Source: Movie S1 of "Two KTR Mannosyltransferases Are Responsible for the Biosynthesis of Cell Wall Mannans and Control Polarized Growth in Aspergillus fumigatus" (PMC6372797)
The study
The authors delete three genes of the KTR family (KTR1, KTR4, KTR7), related to yeast mannosyltransferases, in the mould Aspergillus fumigatus, and compare the mutants with the parental strain and with complemented strains for growth, conidia (asexual spores), cell wall composition and virulence.

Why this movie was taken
It is the reference recording of the parental strain (akuB Δku80, KTR genes intact), to be compared with a similar movie of a mutant. Conidia were inoculated at 5 × 10^5 per ml in 8-well plates in liquid minimal medium buffered with MOPS (pH 7) and kept at 37 °C. Label-free transmitted-light imaging on a Nikon light microscope, magnification ×40; there is no fluorescent marker, so grey levels show only optical contrast. Single panel with black side borders. One photo every 4 min according to the methods; no clock is printed, some file frames are duplicates, and the total duration of this movie is not stated. Scale bar 10 µm.

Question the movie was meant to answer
How does germination of individual conidia proceed over time in the parental strain, including when and where on each conidium any outgrowth appears?

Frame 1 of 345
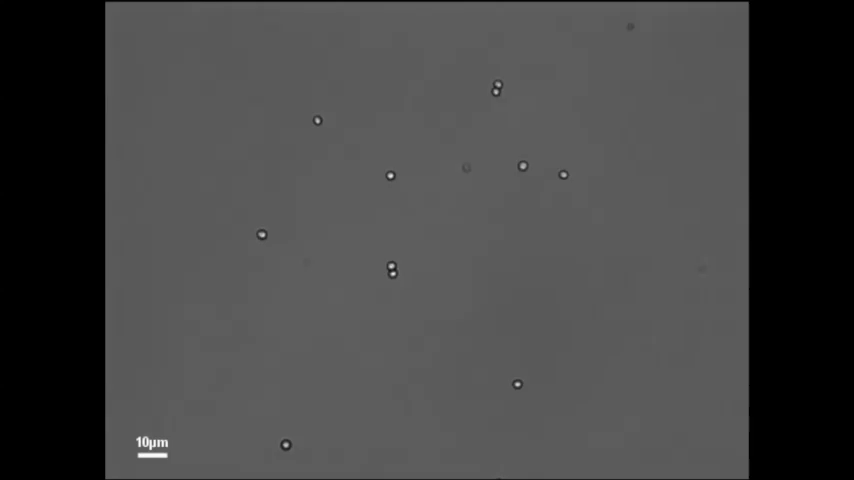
The conidia here are still dormant or only just wetted: eleven sharply focused spores, seven alone and four in two touching pairs, are each compact, round and about 3–4 µm across, with no outgrowth. A few faint spots could be out-of-focus material or marks in the optical path. The bright centre and dark rim reflect refraction by a dense, small sphere, consistent with a resting spore but not a measure of wall thickness.

In *A. fumigatus*, the resting conidium is known to carry a hydrophobin rodlet layer and melanin over a wall of glucans, chitin and galactomannan. Water, a carbon source and warmth restart metabolism. The spore first swells isotropically, taking up water and adding wall all round while the outer layers loosen. A polarity site then forms, secretory vesicles are directed there along the cytoskeleton, and a germ tube emerges and extends at its tip as a hypha.

This parental strain keeps its KTR genes, whose products are related to yeast mannosyltransferases and could therefore influence wall mannan and where new wall is laid down. Its timing of swelling, and the time, number and position of germ tubes on each spore, set the reference for the mutant. The touching pairs may also show whether contact with a neighbour biases the emergence site.

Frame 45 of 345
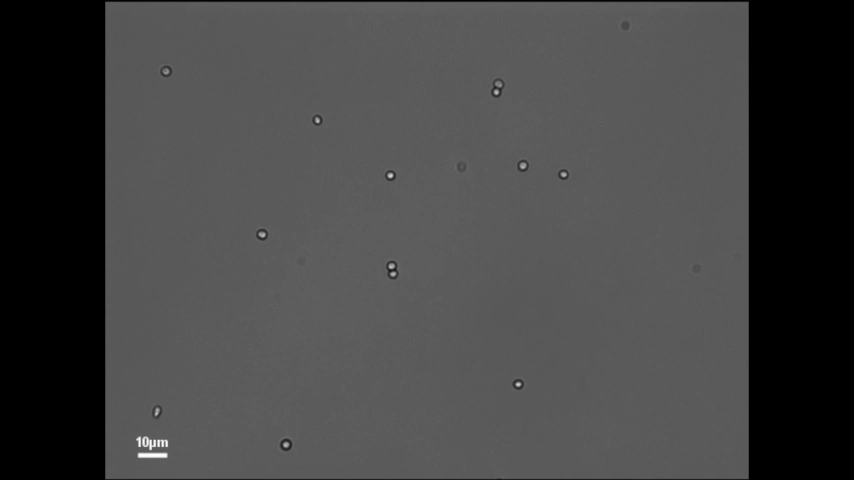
The conidia have not germinated: all eleven original spores stay without an outgrowth, and most keep the compact, highly refractive look of the start. The first sign of a change may be in the upper spore of the upper touching pair, whose bright centre fades steadily while its outline becomes slightly larger; its partner stays bright. That fits early water uptake and breakdown of stored reserves, which lower the refractive index of the cytoplasm, though a small lift out of focus would look similar. If it is real swelling, neighbours in contact are leaving dormancy at different times.

Two objects join the field, probably by settling: a round conidium at the upper left, which later also dims, and an elongated one at the lower left. The latter arrived already elongated, so its shape is not a germ tube formed here.

The faint spots all shift together while the conidia stay put, so they are probably marks in the optical path and not spores.

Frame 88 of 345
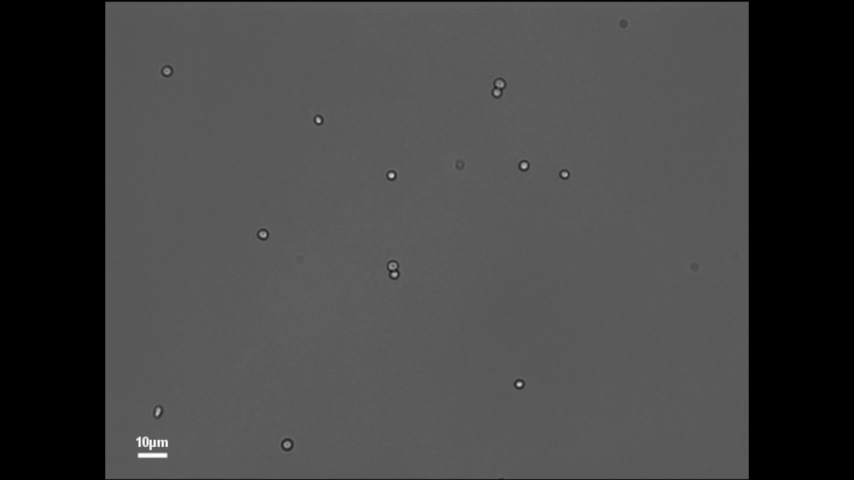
The conidia are leaving dormancy one at a time, and none has yet formed a germ tube. In the lower touching pair, the upper spore loses its bright centre about midway through the interval and looks slightly wider, while its partner stays compact and bright. In the upper pair, the second spore now dims after its already dim neighbour. The solitary spore near the bottom edge loses more than half of its central contrast late in the interval and the mid-left one about a third, while several others remain highly refractive.

Because spores in the same field, even touching ones, change at different times and stay dim, a general focus drift is unlikely. This strengthens the earlier reading of water uptake and reserve breakdown diluting the cytoplasm. The outlines remain round, so any expansion is still isotropic, with no visible polarity site. Since touching spores share the same medium, the stagger probably reflects differences between individual spores, such as wall permeability or stored reserves, which these images cannot separate. Asynchronous exit from dormancy is known for this species, with causes still unknown [PMC7825634].

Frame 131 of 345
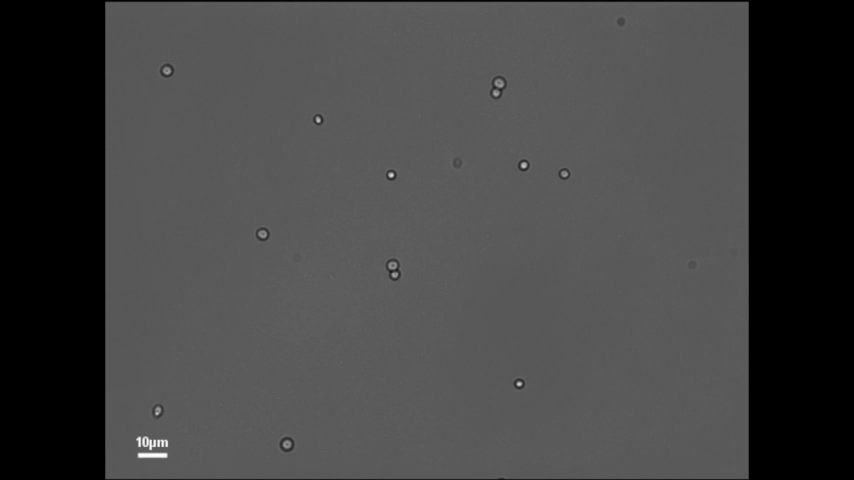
The responsive conidia are now clearly in isotropic swelling. The early dimmers (the upper spore of each touching pair, the mid-left spore, the upper-left arrival and the one near the bottom edge) widen gradually to roughly 4–5 µm including the dark rim, and stay round with evenly grey interiors. In both pairs the centres of the touching spores move slightly apart, as expected if expanding walls push on each other; a focus change would not do this, so the swelling suspected earlier is real.

The lower spore of the lower pair and the far-right solitary spore now dim too, while about four solitary spores remain small and highly refractive. The elongated object broadens into a dimmer oval, so it is probably a living cell taking up water.

Water uptake under turgor probably drives this growth, with wall loosened and added all round. No spore shows a germ tube, so no polarity axis is visible yet.

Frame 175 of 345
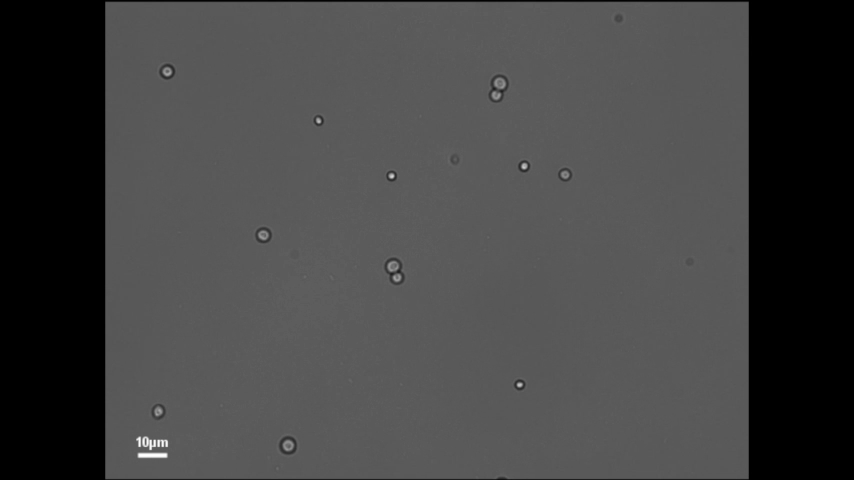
The activated conidia are still swelling isotropically, and none has yet polarised. The upper spore of each touching pair, the mid-left spore and the one near the bottom edge keep widening steadily, the largest reaching about 5–6 µm including the dark rim. The later starters, the lower spores of both pairs and the far-right spore, follow the same course. In each pair the distance between centres grows from about 3–3.5 to 4 µm, a measure of real expansion that does not depend on rim contrast.

The oval cell at lower left becomes plumper and rounder, as expected if turgor stretches a newly yielding wall on all sides. Interiors are now grey and uneven, perhaps showing organelles or vacuoles, which this contrast cannot identify.

Four solitary conidia remain small and highly refractive, so the population is splitting into swelling and apparently dormant spores. The dormant ones could be slow or non-viable. Contact with a neighbour has not stopped swelling.

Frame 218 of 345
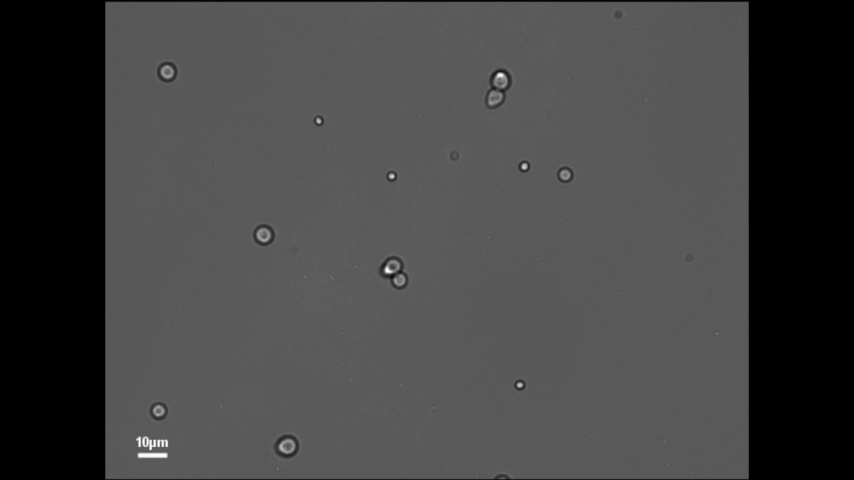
The first conidia are switching from isotropic swelling to polarised growth. The upper spore of the lower pair, still round through most of the interval, bulges on its flank, roughly at right angles to the contact with its neighbour. In the upper pair, the lower spore turns pear-shaped, pointing away from its partner. The upper one gains a bright cap on its far side, probably a bulge tilted out of the focal plane. The spore near the bottom edge is slightly drawn out to one side, a possible early bulge.

Secretory vesicles are probably now focused on one patch of wall, where turgor pushes out the yielding material. No visible bulge lies at a contact, but three cases cannot prove that neighbours repel the site.

The lower spore of the upper pair began swelling late yet polarises before the larger mid-left and upper-left spores, so size alone does not set the timing. These and the other active spores keep swelling, the lower-left oval becoming round, while four remain small and refractive.

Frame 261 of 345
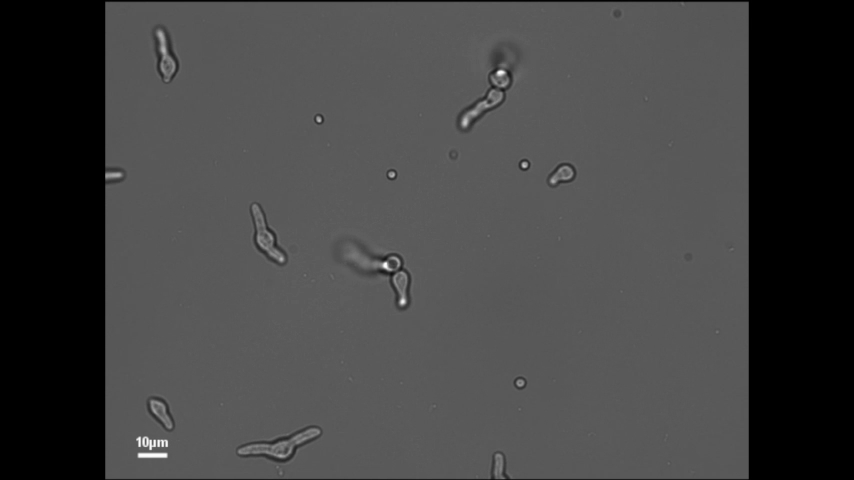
The conidia activated early have all moved from swelling to polarised growth: every one now carries a germ tube, while the spore bodies widen little once a tube has formed, so new wall is probably going mainly to the tips. The spore near the bottom edge extends first to one side, then pushes out a second tube on the opposite side, and the two now span nearly 30 µm. The mid-left spore does the same, its second tube overtaking the first. The upper-left spore and the former oval at lower left show small points opposite their first tubes, possibly second sites. A bipolar pattern is also known in *A. nidulans*; it suggests that an established tip does not block a new, distant polarity site.

In both pairs all four tubes lead away from the contact, strengthening that trend. The blurred tubes of the upper spores confirm out-of-plane growth. The far-right spore polarises last. Germ tubes of cells mostly outside the field also appear at the left and bottom edges.

Four conidia carry no tube, but two of them are leaving dormancy late. The lower-right one dims abruptly just after the interval begins and widens from about 4 to 4.7 µm, and the one near the centre then loses about half of its central contrast while its outline hardly changes yet. The other two stay small and refractive.

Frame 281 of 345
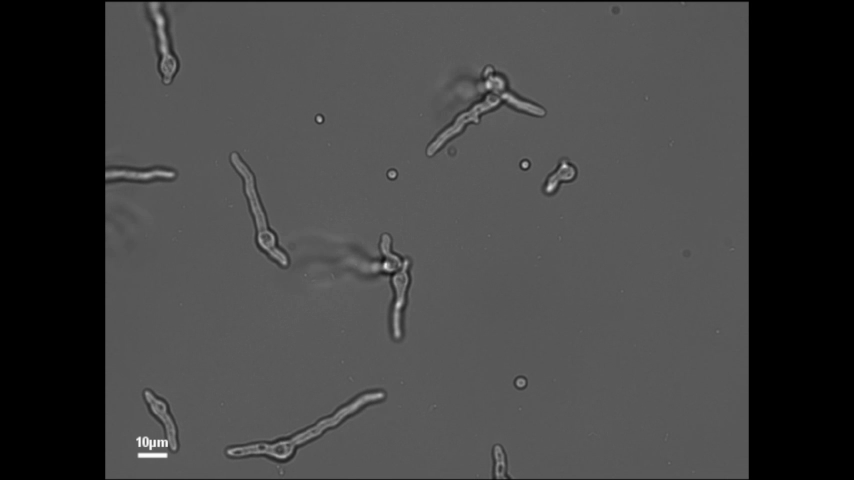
The germlings now concentrate growth in one leading tip while opening further polarity sites. On the spore near the bottom edge, one tube gains roughly 24 µm but the opposite one only about 4; on the mid-left spore the gains are about 18 and 1–2 µm. Vesicle supply is probably biased toward the leading tip, and the dark round bodies in the slower tube may be vacuoles.

In the lower pair, the upper spore emits another tube and its partner a short projection beside the contact. In the upper pair, a tube starts next to the contact and reaches about 15 µm, its parent spore uncertain. This corrects the earlier trend: contact may bias the first site, but does not exclude later ones nearby.

The upper pair then turns abruptly, swinging its blurred tube sideways and revealing small knobs on the upper spore and its partner's tube, possibly a young branch on the latter. The far-right spore gains a second bulge. Of the four conidia without a tube, the two late starters go on swelling isotropically, the lower-right one to about 5.2 µm and the central one to about 4.5 µm, as their predecessors did before polarising; the other two stay compact.

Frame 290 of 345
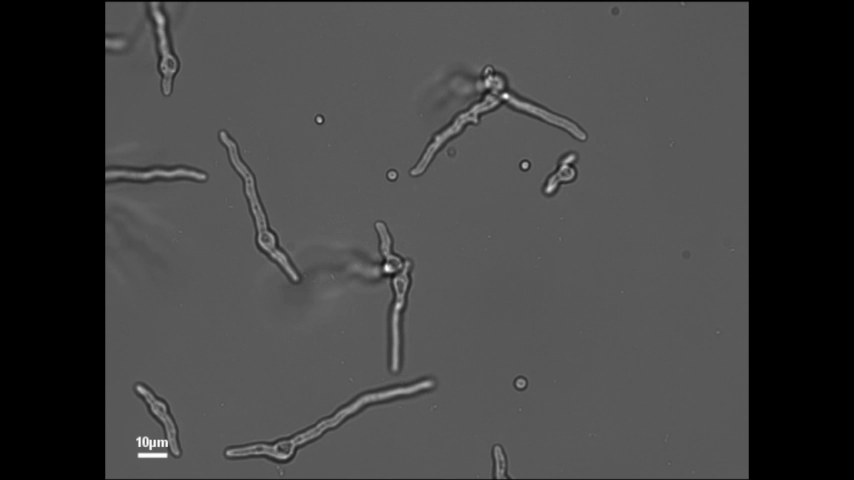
The germlings are still extending at their tips, but the split of growth between tubes is shifting. On the mid-left spore, the formerly slow tube now gains about 7 µm, nearly matching the 8 µm of its opposite. The far-right spore lengthens its second bulge into a short tube while its first tube barely advances. This refines my earlier reading: one tip is not permanently favoured, and vesicle delivery and polarity proteins are probably being redistributed between competing tips. The spore near the bottom edge remains strongly one-sided, with about 17 µm added to one tube and almost nothing to the other.

In the upper pair, the tube beside the contact gains about 16 µm, twice its partner's gain, so starting next to a neighbour does not slow it. The lateral knobs there, and the short projection at the lower pair's contact, hardly grow, so they may be stalled or weakly supplied sites.

The upper-left spore turns its small point into a real second tube, confirming bipolar germination. Four conidia remain ungerminated.

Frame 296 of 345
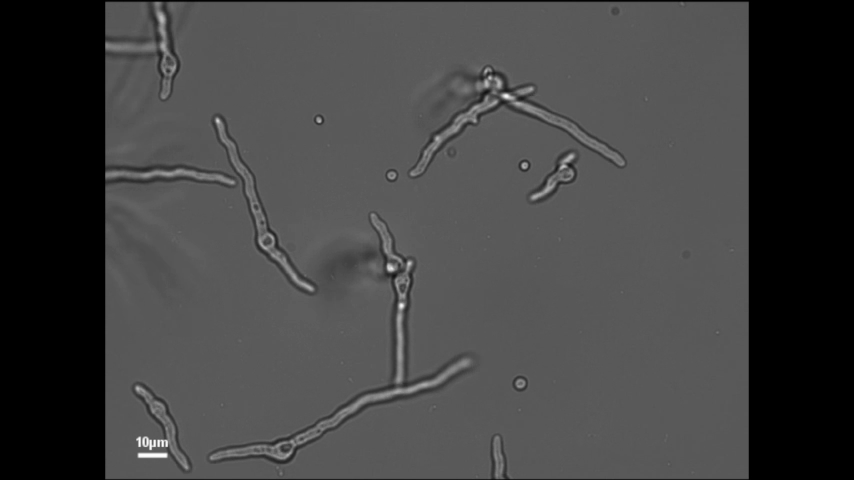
The germlings keep sharing growth between several tips, and neighbouring germlings now begin to meet. The spore near the bottom edge adds about 15 µm to its leading tube, but its almost stalled opposite tip also resumes, gaining about 6 µm; the mid-left spore extends both ends by about 6 µm. Slow tips are therefore paused rather than shut down, probably because vesicle supply to them fluctuates.

In the upper pair, the tube beside the contact adds about 16 µm and its partner stops, while late in the interval another tube appears at the junction and reaches roughly 10 µm. Its alignment with the stopped tube suggests a second site on the same spore, though its base is hidden and it may have risen into focus.

The lower pair's downward tube reaches the bottom germling's hypha without visibly veering away. It could be touching, passing over or under, or halted; fusion cannot be judged here. A hypha from the left edge similarly meets the upper-left germling. Four conidia remain ungerminated.

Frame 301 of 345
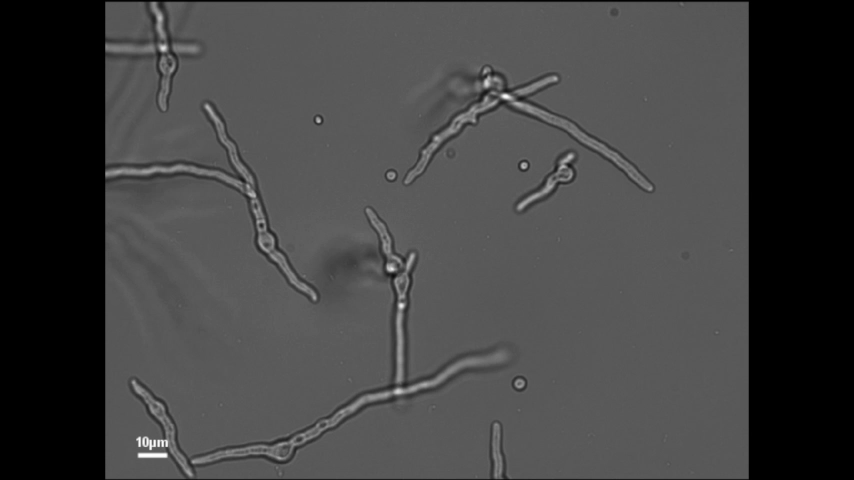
The germlings are extending into one another's space, and contact is not stopping them. The hypha behind the upper-left germling emerges on its far side, about 14 µm further on, so it crosses at another depth rather than fusing or halting. A faint tip below the bottom germling's hypha suggests that the lower pair's tube is also passing it. The other left-edge hypha reaches the mid-left germling and bends along its tube, perhaps steered by the wall. Overlap there cannot show fusion.

Supply keeps shifting between tips. The upper pair's stopped tube resumes (about 4 µm) while its aligned counterpart adds 9 µm, confirming real tip growth. The far-right spore's first tube now gains about 6 µm as its second stands still. The lower pair's projection beside the contact lengthens by about 3 µm, so my earlier "stalled" reading was premature for that site.

A faint cross-line near the mid-left spore could be a first septum or a vacuole edge. Four conidia remain ungerminated.

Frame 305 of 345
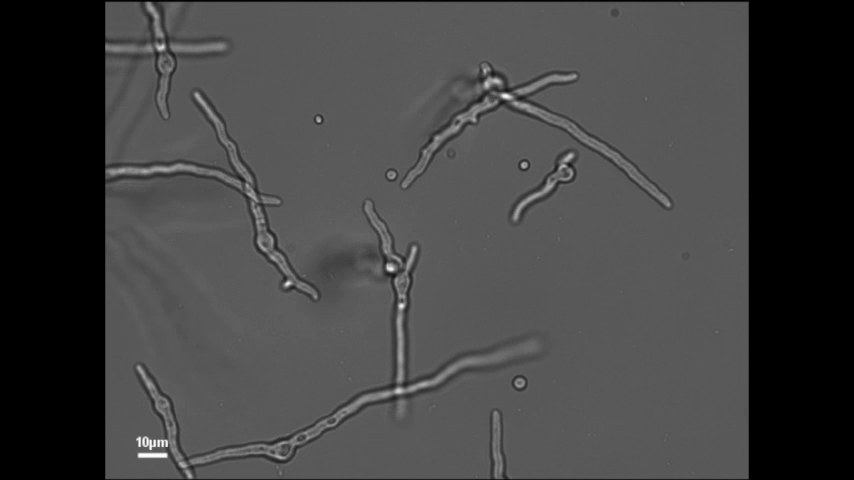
The mid-left germling has begun to branch from the side of a tube. Its lower tip stops, and about 10 µm behind it a small, bright knob appears on the flank and enlarges, while its upper tip gains about 5 µm. Vesicle delivery has probably been diverted from the paused tip to a new polarity site there; the brightness suggests the knob is tilted out of the focal plane. The cross-line near that spore persists, which favours a septum without proving it.

The hypha from the left edge now emerges about 9 µm beyond the mid-left tube, so it crossed, and my earlier idea of steering along the wall is weakened. The lower pair's tube is now clearly past the bottom germling's hypha. That germling's slower tube now reaches the lower-left germling, with contact or fusion unresolved.

Elsewhere supply stays uneven: the bottom germling's leading tip gains about 12 µm and the upper pair's two rightward tubes 7–8 µm, but its third only 1–2 µm. Four conidia remain ungerminated.

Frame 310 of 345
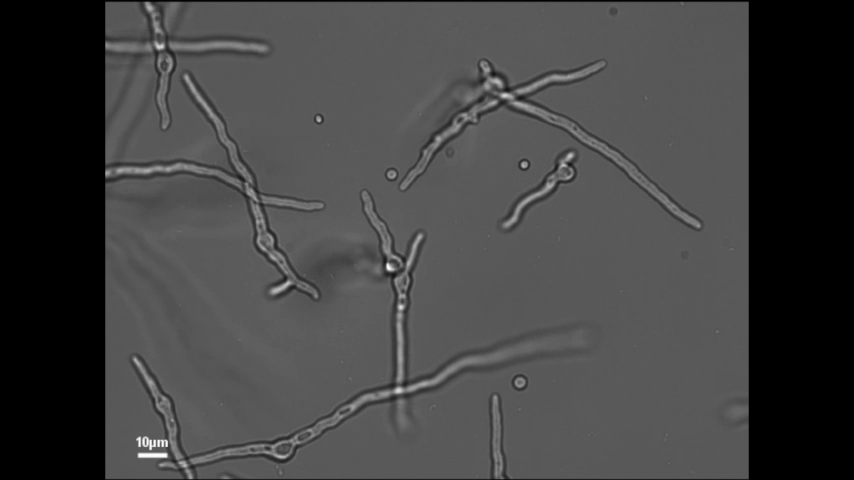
The germlings are turning new polarity sites into growing hyphae while leaving some older tips idle. On the mid-left germling, the flank knob lengthens steadily by about 6 µm, which confirms a true lateral branch. The tip ahead of it stays still, while the opposite tip gains about 7 µm. This supports diversion of vesicles from the paused tip to the branch, though vesicles cannot be seen here.

The bottom germling's slower tube emerges beyond the lower-left germling, resolving the earlier uncertainty: contact did not stop it, so it probably passed at another depth, and nothing here indicates fusion. Its leading tip adds about 18 µm, while dark bodies in the older part of that tube become longer, probably vacuoles enlarging or merging as cytoplasm moves forward.

The upper pair's two rightward tubes gain about 13 and 10 µm, but the third almost nothing. The far-right spore also favours one tube. Four conidia remain ungerminated.

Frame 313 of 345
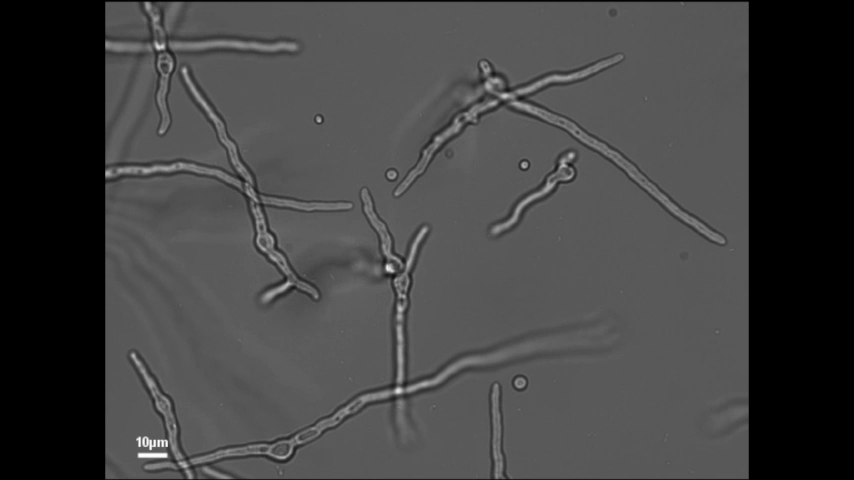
The germlings remain in steady tip growth, and the longest hyphae extend fastest. The two left-edge hyphae and the upper pair's longest rightward tube each add about 10 µm, the bottom germling's blurred leading tip about 9, and most shorter tubes only 1–5. In other filamentous fungi, extension speeds up as a longer stretch of cytoplasm feeds vesicles to the tip, which probably applies here.

Supply is still shared unevenly within each germling. The upper pair's third tube, nearly idle before, gains about 3 µm, so it was paused rather than exhausted. On the mid-left germling the lateral branch gains 3–4 µm and the opposite tip about 2, while the tip ahead of the branch stays still. The far-right spore again extends only one tube.

The bottom germling's slower tube continues about 5 µm further past the lower-left germling, supporting crossing without arrest. More tips enter from the bottom and right edges, the latter out of focus. Four conidia remain ungerminated.

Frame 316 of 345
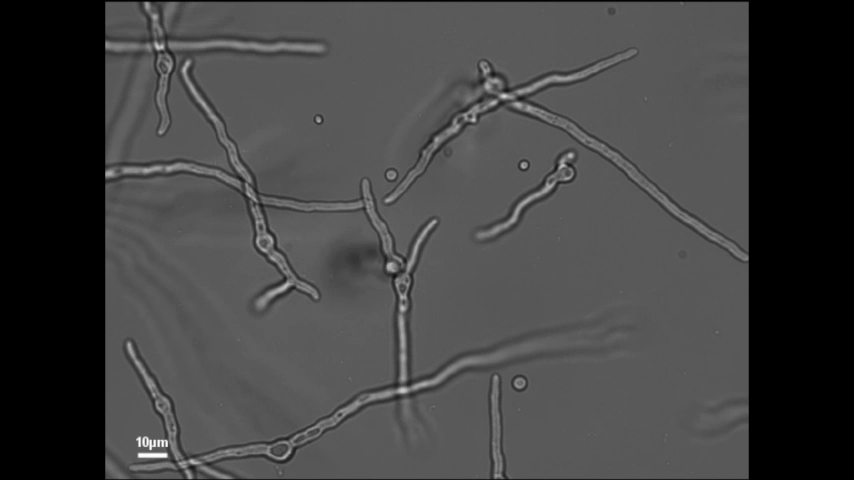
The germlings keep extending at their tips, and one hypha meets another germling. The lower left-edge hypha gains about 4–5 µm and reaches the upward tube of the lower pair, then shows no tip on the far side. It may be halted, fused or hidden while crossing; since earlier encounters ended in crossing, that is likeliest.

Late in the interval, just after this contact, the lower pair's blurred out-of-plane tube collapses into a compact dark patch, its upper spore's bright spot changes and the downward tube shifts by roughly 1 µm. The germling has probably tilted, perhaps pushed by the arriving hypha or by its own growing tubes.

The fastest tips remain the upper left-edge hypha and the upper pair's longest tube, about 10 µm each, the latter reaching the field edge. Allocation is unchanged in the mid-left germling: its branch gains about 3 µm while the tip ahead stays still. The upper-left germling's downward tube is also idle. Four conidia remain ungerminated.

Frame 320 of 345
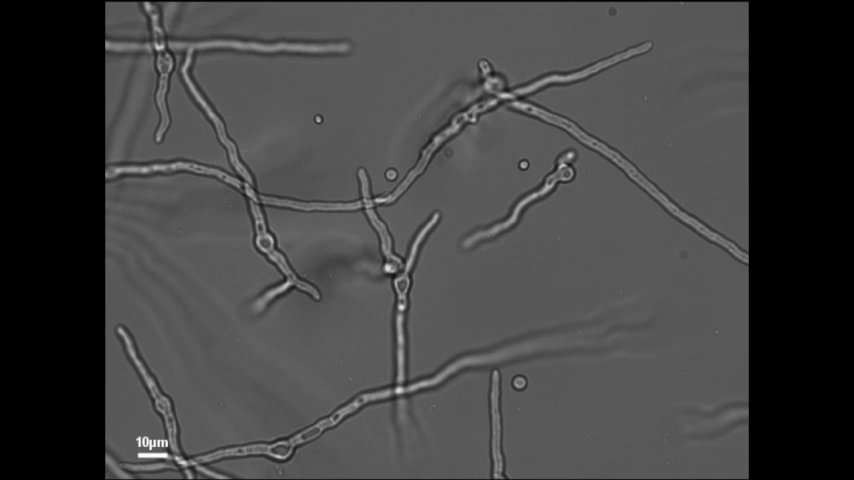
The hyphae keep growing at their tips, and two from different germlings now meet nearly end to end. The lower left-edge hypha emerges beyond the lower pair's upward tube, so it was crossing, as suspected. Beyond it, the roughly 8 µm gap to the upper pair's third tube closes by mid-interval, and the ends then overlap. How much each tip contributed is unclear. *A. fumigatus* hyphae can fuse, but overlap here shows neither fusion nor attraction, and chance crossing remains possible.

The lower pair keeps tilting: its blurred tube spreads from a compact patch into a long streak, and the downward tube shifts by about 1 µm again. Drag from the crossing hypha is possible.

The upper left-edge hypha gains about 8 µm, while the far-right spore's first tube adds about 5 and its second stays idle. The upper-left germling's downward tube resumes (about 2–3 µm), so it was only paused. The mid-left upward tip reaches the upper left-edge hypha. Four conidia remain ungerminated.

